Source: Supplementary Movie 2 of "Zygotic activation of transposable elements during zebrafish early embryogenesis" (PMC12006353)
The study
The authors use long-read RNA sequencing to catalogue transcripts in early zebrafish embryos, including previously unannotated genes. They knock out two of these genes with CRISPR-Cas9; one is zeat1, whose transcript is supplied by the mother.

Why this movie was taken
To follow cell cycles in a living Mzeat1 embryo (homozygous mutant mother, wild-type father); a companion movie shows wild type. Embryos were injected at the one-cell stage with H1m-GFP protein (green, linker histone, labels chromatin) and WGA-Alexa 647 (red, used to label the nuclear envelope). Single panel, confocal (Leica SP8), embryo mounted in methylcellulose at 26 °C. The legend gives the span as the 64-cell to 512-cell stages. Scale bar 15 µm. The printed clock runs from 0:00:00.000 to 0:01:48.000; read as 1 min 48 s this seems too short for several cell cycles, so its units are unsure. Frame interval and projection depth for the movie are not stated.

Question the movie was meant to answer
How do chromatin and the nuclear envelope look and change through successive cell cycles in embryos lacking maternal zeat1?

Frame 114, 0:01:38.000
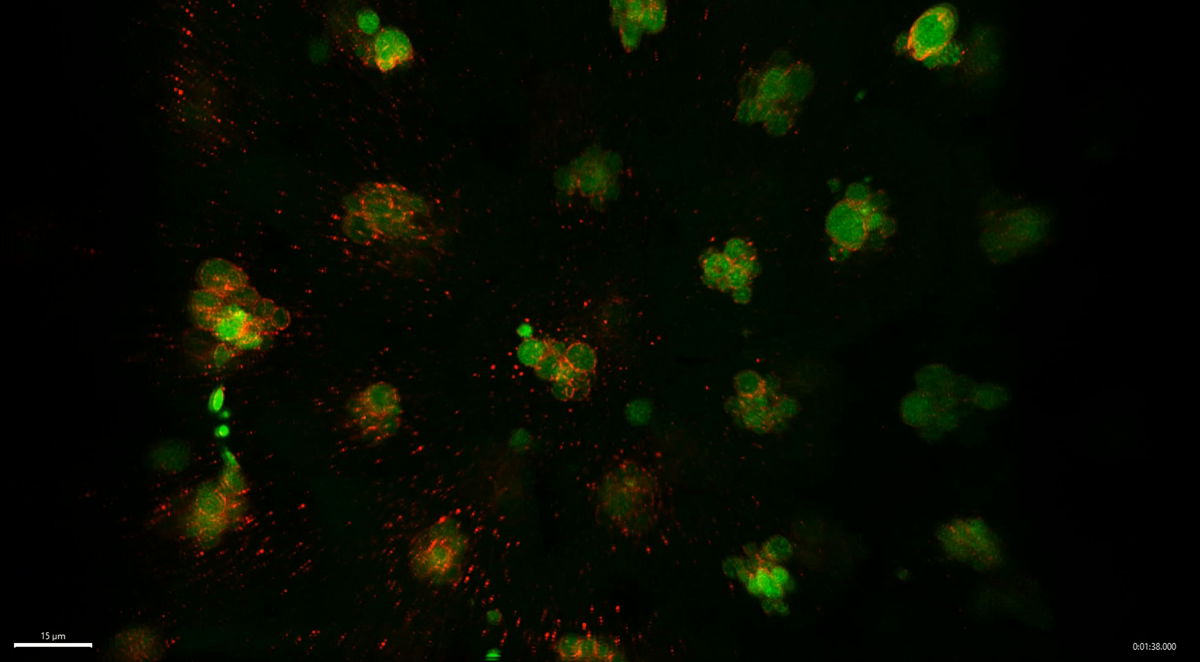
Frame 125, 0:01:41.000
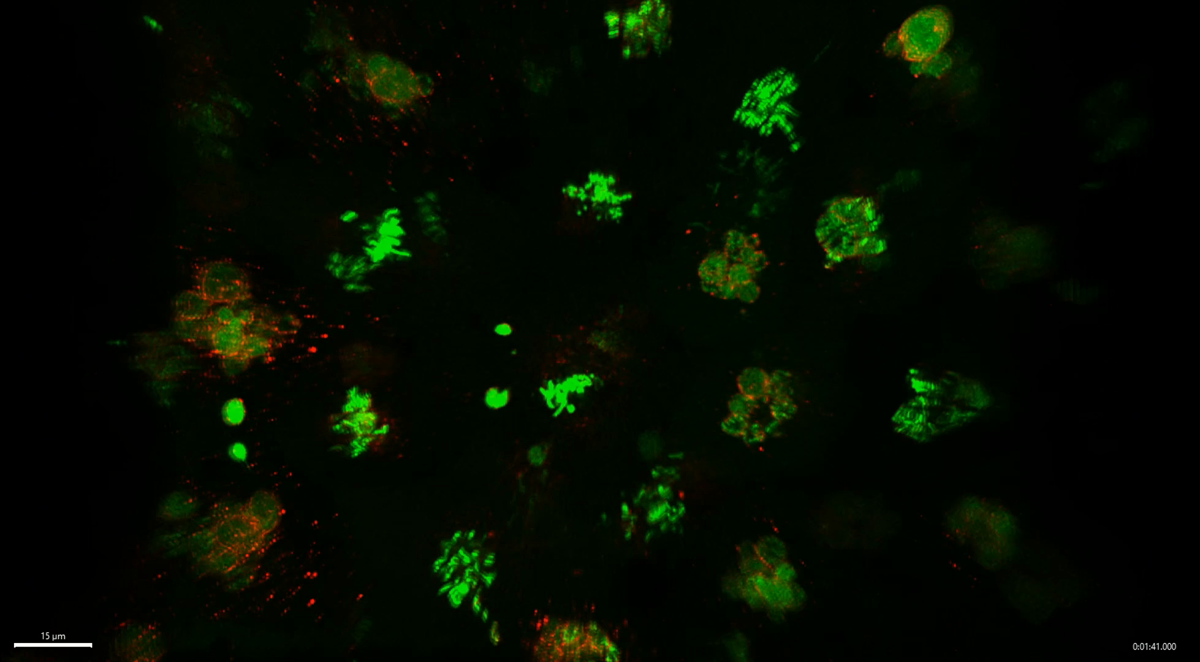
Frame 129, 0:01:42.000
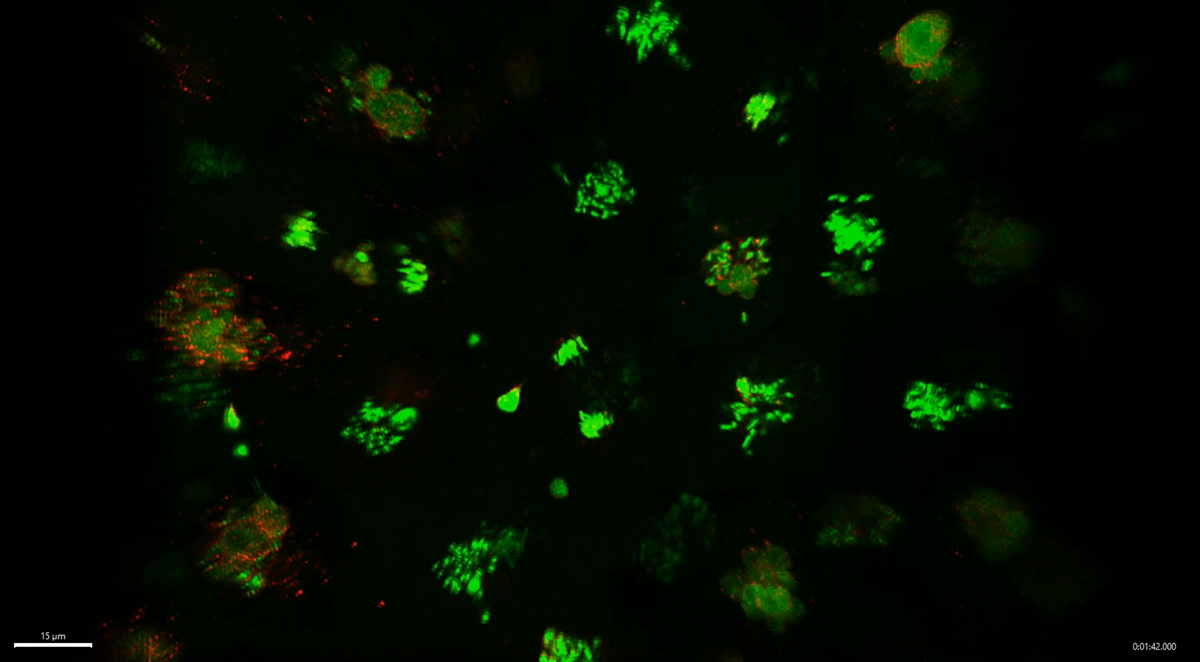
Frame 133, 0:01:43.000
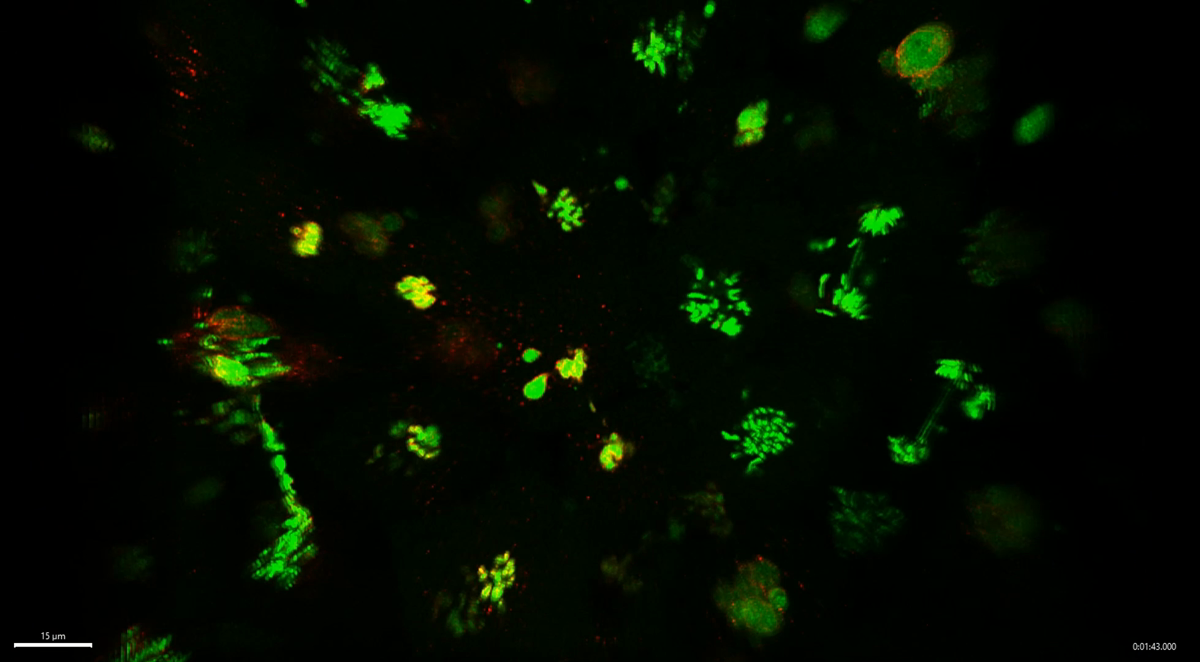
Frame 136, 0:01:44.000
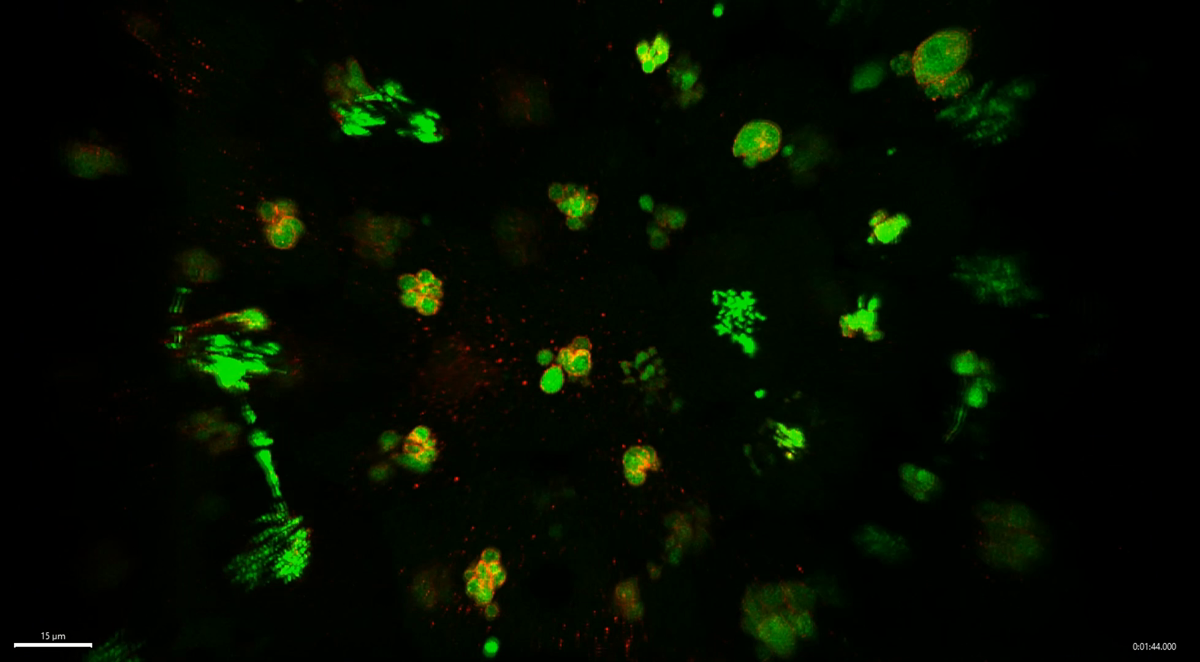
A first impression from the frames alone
The lineage with repeated congression failure seems to skip or greatly delay the fifth mitosis, so the corner nucleus is not the only one that waits. Seen: these nuclei leave the fourth mitosis at about 1:36-1:38 and look like lobed, decondensed H1m in every later sheet frame (1:38, 1:41-1:48), while most neighbours divide. Their ancestor condensed among the first at frame 31, was intermediate at frame 61 and was late at frames 88-95, so its rank slid over the cycles. With seven to nine clock units per cycle, plates were due at about 1:43-1:45. This corrects note 19, which called the corner nucleus the last to wait. Inference: damaged or mis-segregated chromatin may lengthen S phase or trigger a replication checkpoint before the usual transition. Both nuclei dim late, so drift out of focus weakens the reading.

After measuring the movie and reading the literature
Slow nuclei in mutant fish embryo: delayed, not skipping
Two nuclei (with a third elsewhere) among 17 followed in one zebrafish embryo lacking maternal zeat1 wait longer than the rest before the fifth filmed division, but two of the three begin condensing in the last image, one of 10 nuclei followed in a normal embryo is also slow, and the movies cannot show that chromosome errors cause the wait.

Zebrafish blastomeres divide nearly together until about the tenth cycle, then fall out of step. The claim was that in an embryo lacking maternal zeat1, a lineage that twice left chromosomes off its metaphase plate skips or greatly delays the fifth filmed mitosis, perhaps because damaged chromatin slows the cycle. The cause could not be tested directly: there are no volumes, ploidy or checkpoint readings, and one embryo per genotype.

What is seen. The movie holds 41 real images. The lineage shows strays at 1:17-1:18 and 1:24-1:25, and its two products leave mitosis 4 at about 1:36, later than most. Of 17 nuclei followed from mitosis 4, 14 divided again in 9-11 units; the pair are past 12 and the corner nucleus past 13. Texture measurements agree and detect condensation in on-time neighbours. In the last image the right nucleus and the corner nucleus start condensing. So the right one is delayed and has not skipped. The left one is half outside the field, so its fate is unknown.

What speaks against chromosome error as the cause. Twelve of 15 nuclei leaving a faulty mitosis 4 divided on time, including both from the worst one. The slow right nucleus was not on the stray side at mitosis 3. The corner's probable sister was on time. In wild type, one of 10 nuclei, round and intact, took 14 units against 9-12.

What speaks for it. The mutant laggards stand further from their peers (3.7-5.3 SD or more) than the wild-type one (3.0 SD), and the lineage's rank did slide. With just two or three clean nuclei, the error comparison has no power (p = 0.46-1.0).

Size was probed by crowding. Late mutant nuclei sit closer to neighbours (rho -0.56), but the trend vanishes without the three late nuclei and is absent in wild type.

The best reading, at about 55%, is ordinary spread in cycle length near the midblastula transition (inference). Error-driven delay stays possible in this one lineage.

The paper reports failed karyomere fusion and later arrest, with no cycle timing in Fig. 6, Supplementary Fig. 19, the Methods or the review file. Loss of synchrony at this stage is published for wild type, as are missing checkpoints before it. Two relevant papers could not be opened.

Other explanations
1. Mis-segregated or damaged chromatin lengthens S phase or triggers an early checkpoint (about 25%). For: the lineage with strays at two successive mitoses slides from on time to last, both descendants late, excess larger than the wild-type case; cells with scatter at mitosis 4 are late in 1 of 3 versus 2 of 14 others (p = 0.46, a check, no power). Against: 12 of 15 error nuclei on time, 2 of 2 from the worst mitosis 4 on time, and the same left-edge lineage with scatter at mitosis 3 took 9 next; the corner's sister on time. One lineage only.
2. Larger DNA content or higher N:C ratio, through non-disjunction or failed cytokinesis (about 12%, overlaps 1). For: crowding correlation in the mutant, with R the most crowded. Against: it fails in wild type and without the late three; at four units after telophase LL and R had projected areas (2630, 2693 px) inside those of two on-time controls (2150, 4119 px), a crude test. R splits at mitosis 4; LL's partner was not clearly seen.
3. Edge position, local temperature or light damage (about 6%). Distance to edge versus interval: rho -0.29, p = 0.26, not supported.
4. Missed division or focus artefact (under 2% for LL to frame 144 and R to 151): envelopes and lobes stay resolved.

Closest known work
Nearest: PMC13680386 (opened). Zebrafish division cycles 7-9 are meta-synchronous; synchrony falls sharply at cycle 10 and is almost gone by 11-12. Same: cells in one embryo drift apart in this window. Differs: fixed embryos, no zeat1 loss or segregation errors. Left as new: only that a few nuclei, including one stray-bearing lineage, are late in one Mzeat1 embryo.
PMC4351100 (opened): control cleavage cycles about 16 min; spindle checkpoint gained only at the midblastula transition; reviews N:C and Chk1 control. No link from an error to the next interphase.
PMC7179931 (opened): brambleberry mutants have micronuclei and arrest around the midblastula transition; p10umal mis-segregates DNA yet shows PCNA on time, read there as absent checkpoints. No lineage timing.
PMC4527282 (opened): esco2 mutants at 24 h have scattered chromosomes and prolonged mitosis, not a prolonged next interphase.
PMC3700733 and PMC4614548: tried, not in the open collection, so a report there cannot be excluded.

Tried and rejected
Skipped division: rejected for R (condensing at frame 151); undecided for LL, half out of view at 148-151.
Focus loss: rejected; the index detects condensation in an on-time nucleus of similar early brightness to R (near 930,400; mean 31-35 against 29-46 at frames 114-121).
Plates due at 1:43-1:45: replaced by measured 9-11 units, anaphase due at about 1:45-1:47.
Error predicts lateness: tested, no association, but no power.
Crowding predicts lateness: positive in the mutant only because of the three late nuclei, absent in wild type; chosen after seeing the late nuclei.
Edge distance: no association.
Mutant cycles slower than wild type: not seen in this pair of movies (mitosis 3-4 median 8.5 against 11; one embryo each, no genotype claim).
Not possible here: z-stacks, cell volumes, ploidy, Chk1 or Cdk1 tests, a second mutant embryo, absolute minutes.

